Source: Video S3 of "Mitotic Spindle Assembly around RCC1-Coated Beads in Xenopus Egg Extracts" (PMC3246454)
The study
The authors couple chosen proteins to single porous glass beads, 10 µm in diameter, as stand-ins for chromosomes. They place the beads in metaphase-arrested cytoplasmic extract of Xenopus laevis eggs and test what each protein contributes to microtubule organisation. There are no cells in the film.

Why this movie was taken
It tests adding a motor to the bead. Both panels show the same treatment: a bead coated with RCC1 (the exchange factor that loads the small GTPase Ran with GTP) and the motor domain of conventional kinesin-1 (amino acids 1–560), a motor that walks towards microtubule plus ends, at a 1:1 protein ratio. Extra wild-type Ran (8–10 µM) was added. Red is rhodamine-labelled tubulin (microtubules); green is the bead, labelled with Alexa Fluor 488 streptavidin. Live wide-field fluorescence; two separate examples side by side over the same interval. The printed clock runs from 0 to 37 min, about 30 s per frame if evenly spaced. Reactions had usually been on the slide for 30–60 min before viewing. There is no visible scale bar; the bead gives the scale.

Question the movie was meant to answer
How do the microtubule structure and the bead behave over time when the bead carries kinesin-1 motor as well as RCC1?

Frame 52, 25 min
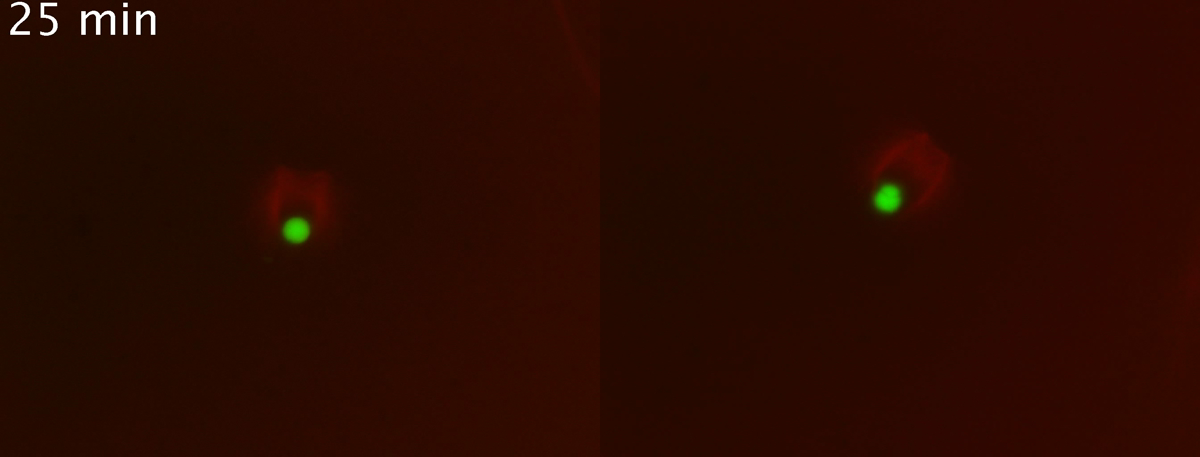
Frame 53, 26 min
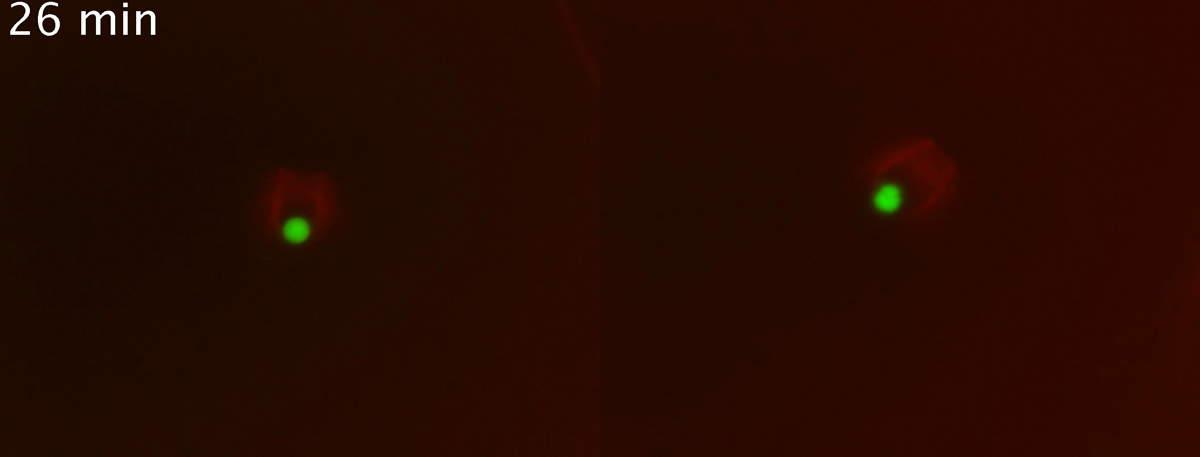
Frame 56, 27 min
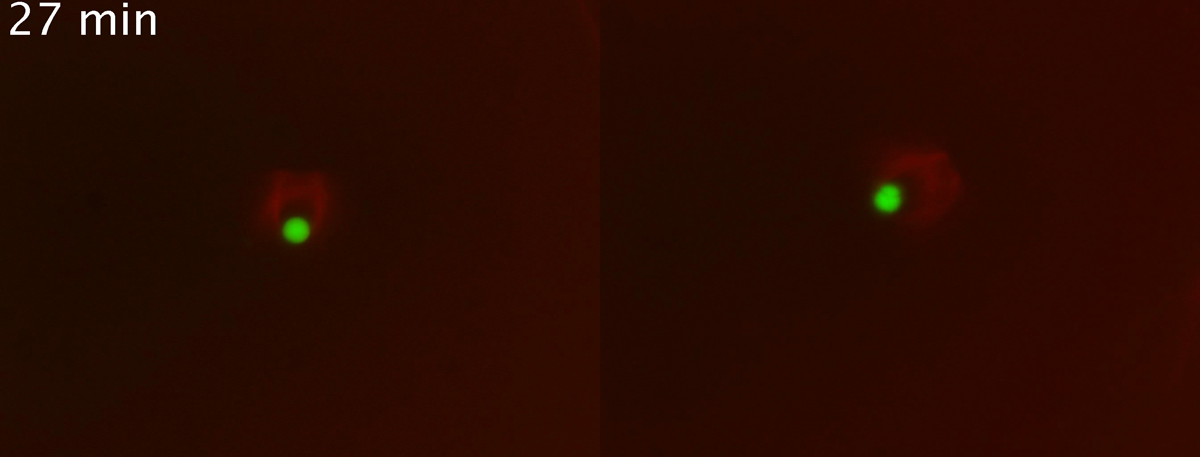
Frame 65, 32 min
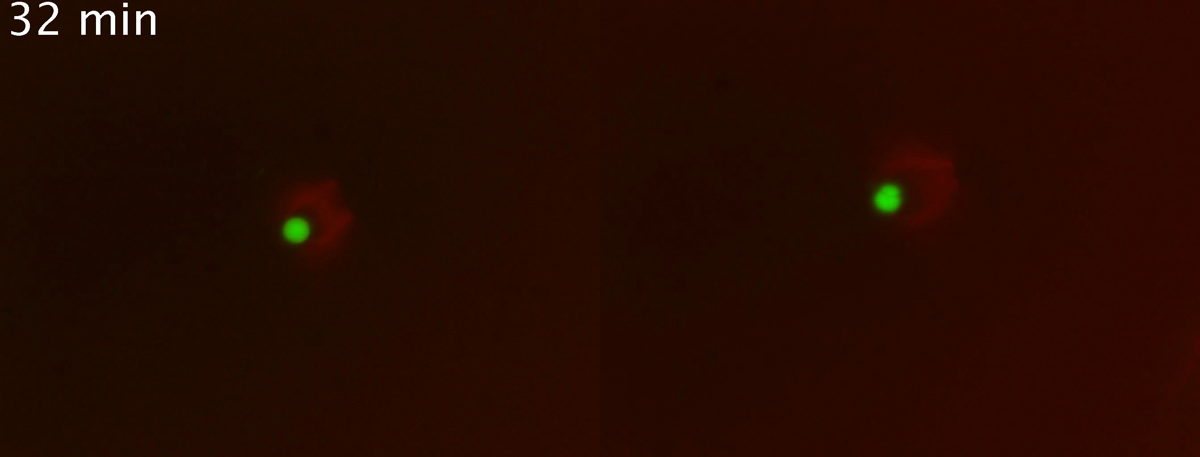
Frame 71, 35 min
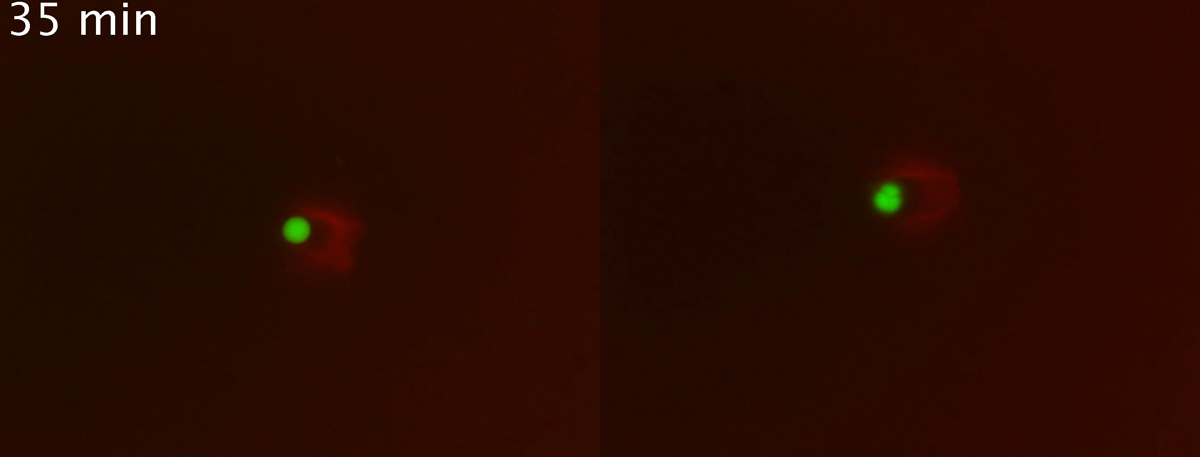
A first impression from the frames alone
A speck circles the left bead at a steady angular pace for about 200°, while the array turns in one burst and stops. Seen: a faint, small object, apparently in the bead's Alexa 488 channel, can be followed from one side of the bead at about 24 min round to the array's side at 37 min. It goes in the array's turning sense, at very roughly 15–20° per minute, and drifts outward. The array is almost still until about 28 min, turns nearly 100° by 34 min (briefly about 40° per minute), then stops or reverses slightly while the speck continues. This extends my notes, which picked the speck up only at 26 min. Inference: the surroundings may circulate persistently, with the array gripping the bead and slipping only when the load exceeds bead-bound attachments (stick–slip). Alternatively, array motors stir the extract. A fragment carrying bead coat could even move along unseen microtubules. Nothing in the background predicts a vortex around a bead. The weak point is that it is one speck, assumed to be the same one across frames where it is hard to see.

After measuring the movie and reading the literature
Drifting fluorescent speck curls around a fixed bead
One green speck in one of two panels really does pass most of the way round a motor-coated bead, but it first went the other way and the extract on all sides drifts in one direction, so a steady whirlpool is not shown, although a weak clockwise twist in the drift and the speck's local turn-back remain unexplained.

The question was whether a faint speck shows that extract circulates round a kinesin/RCC1 bead while the array sticks and slips. All of this rests on one speck, in one of two panels of one movie.

The speck is real: one elongated green-channel object, followed from frame 30 to 75 and above a random-window null in 45 of 46 frames. From frame 51 it runs clockwise through 211 degrees at about 18 degrees per minute, moving outward. The array holds until about frame 59, swings to about 95-100 degrees and stops. These parts of the first reading hold.

The missing part changes the meaning. The speck came in from the upper left and first went about 105 degrees counter-clockwise, then turned sharply below the bead at frames 49-51. The path is an S.

The film holds independent tracers, small dark bodies in the tubulin background. In frames 58-67 and 66-75 they move down and right in all four sectors round the bead, none of 20 shuffles scoring as high in any sector. A closed clockwise vortex needs leftward motion below and upward motion at the left; neither is seen. Late on, the speck moves much as the drift above the bead does.

Evidence against my reading: when the mean drift is subtracted, a clockwise residual of 3.2, then 1.8 px per frame remains. It may be uneven drift or a weak swirl. A separate fit favoured no clockwise swirl for 66-75, but its jackknife is wide, and it failed its control for 57-66 and near the bead. Three linked bodies go counter-clockwise, but none lies above or to the right.

One thing drift cannot explain. At frames 50-62 the speck climbs the bead's left side while tracers further left go down. The array was nearly still for most of this. Tracers close to the bead could not be read then, so the decisive test is missing. Transport on unseen microtubules, a short-range flow or flow at another depth remain open. Its median speed, 0.18 um/s, resembles dynein-coated beads in extract (0.2 um/s; PMC7759381), only a resemblance.

The bead hardly moves, so it is probably stuck to the glass, and the array may swing like a weather vane; both are inferred from single events. The paper passages and Figs 3 and 4 do not mention speck or swing, but say beads often crack, so a coated shard is plausible. No other movie has a comparable speck.

Verdict: motion real, persistent vortex and stick-slip not supported, weak or short-range swirl not excluded.

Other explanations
1. Persistent closed bulk vortex with stick-slip array (first reader): 0.06. For: 211 deg clockwise at about 18 deg/min; clockwise residual 3.2 and 1.8 px/frame. Against: the same speck first went about 105 deg counter-clockwise; 4 of 4 sectors drift one way late on. Stick-slip itself has no test: 1 array, 1 swing. 2. Short-range swirl made by or near the array, superposed on drift: 0.2. For: reversal happens only near the array; clockwise residual in both measurable intervals, larger (3.2) while the array swings. Against: the speck turned in f50-59 with the array almost still and went on after it stopped; near-field fit (75-160 px) unstable and failed its injected control. Not excluded. 3. Motor transport of a coated shard on unseen microtubules: 0.2. For: median 0.18 um/s resembles 0.2 +/- 0.1 um/s of dynein-coated beads. Against: speed includes drift, peaks are higher, no tracks seen, different asters. 4. Flow at another depth: 0.15. For: wide field, varying brightness. Against: no direct evidence. (2-4 are alternatives for the local cause, so lie partly inside the best explanation.) 5. Several specks or noise: under 0.03. 6. Array burst as weather-vaning in faster drift: right-sector drift (1,3) in f50-62, unstable, then (5,12) in f58-67. 1 event; against it, the right panel's array also turns with little measured drift. Untested.

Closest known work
Nearest opened: PMC7759381 (passages). Same: particles in Xenopus egg extract move by motors and with co-moving cytoplasm; dynein-coated beads 0.2 +/- 0.1 um/s; compensatory flows outside separating asters. Differs: asters, not a kinesin/RCC1 bead; inward, not curling, motion. PMC3246454 (source, opened): same film and bead cracking, no speck. Abstract only: PMC3253673 (simulated motor-filament vortices), PMC7876049 (kinesin-6 beads on helical paths round a microtubule). Left as new: one speck's S-shaped path with a turn against the ambient drift beside a push-pole array; searches brought up no such report.

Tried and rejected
First automatic track locked onto the clock text, redone with it masked. Median-subtracted dark-spot linking gave mostly array-edge artefacts; replaced by constant-velocity linking with shuffled null. Plain cross-correlation gave meaningless early peaks. In a check peaks near 0-2 px/frame may be static compression pattern, and its top window in f58-68 and bottom window in f52-62 fell below their nulls; so early and right-panel values are not relied on, and a check repeats the late test by sector with 20 shuffles and jackknife. A check also fails in f50-62 for top (9 of 20 shuffles higher) and bottom (1 of 20). The swirl fit failed its injected control in f57-66. Two long-lived left tracers barely moved, (-0.3,1.8) and (0.5,2.0) px/frame, probably the same body, slower than the sector mean, so drift is not uniform. Software registration to the bead: no blank borders, not fully excluded; it could not make the speck move against common drift.

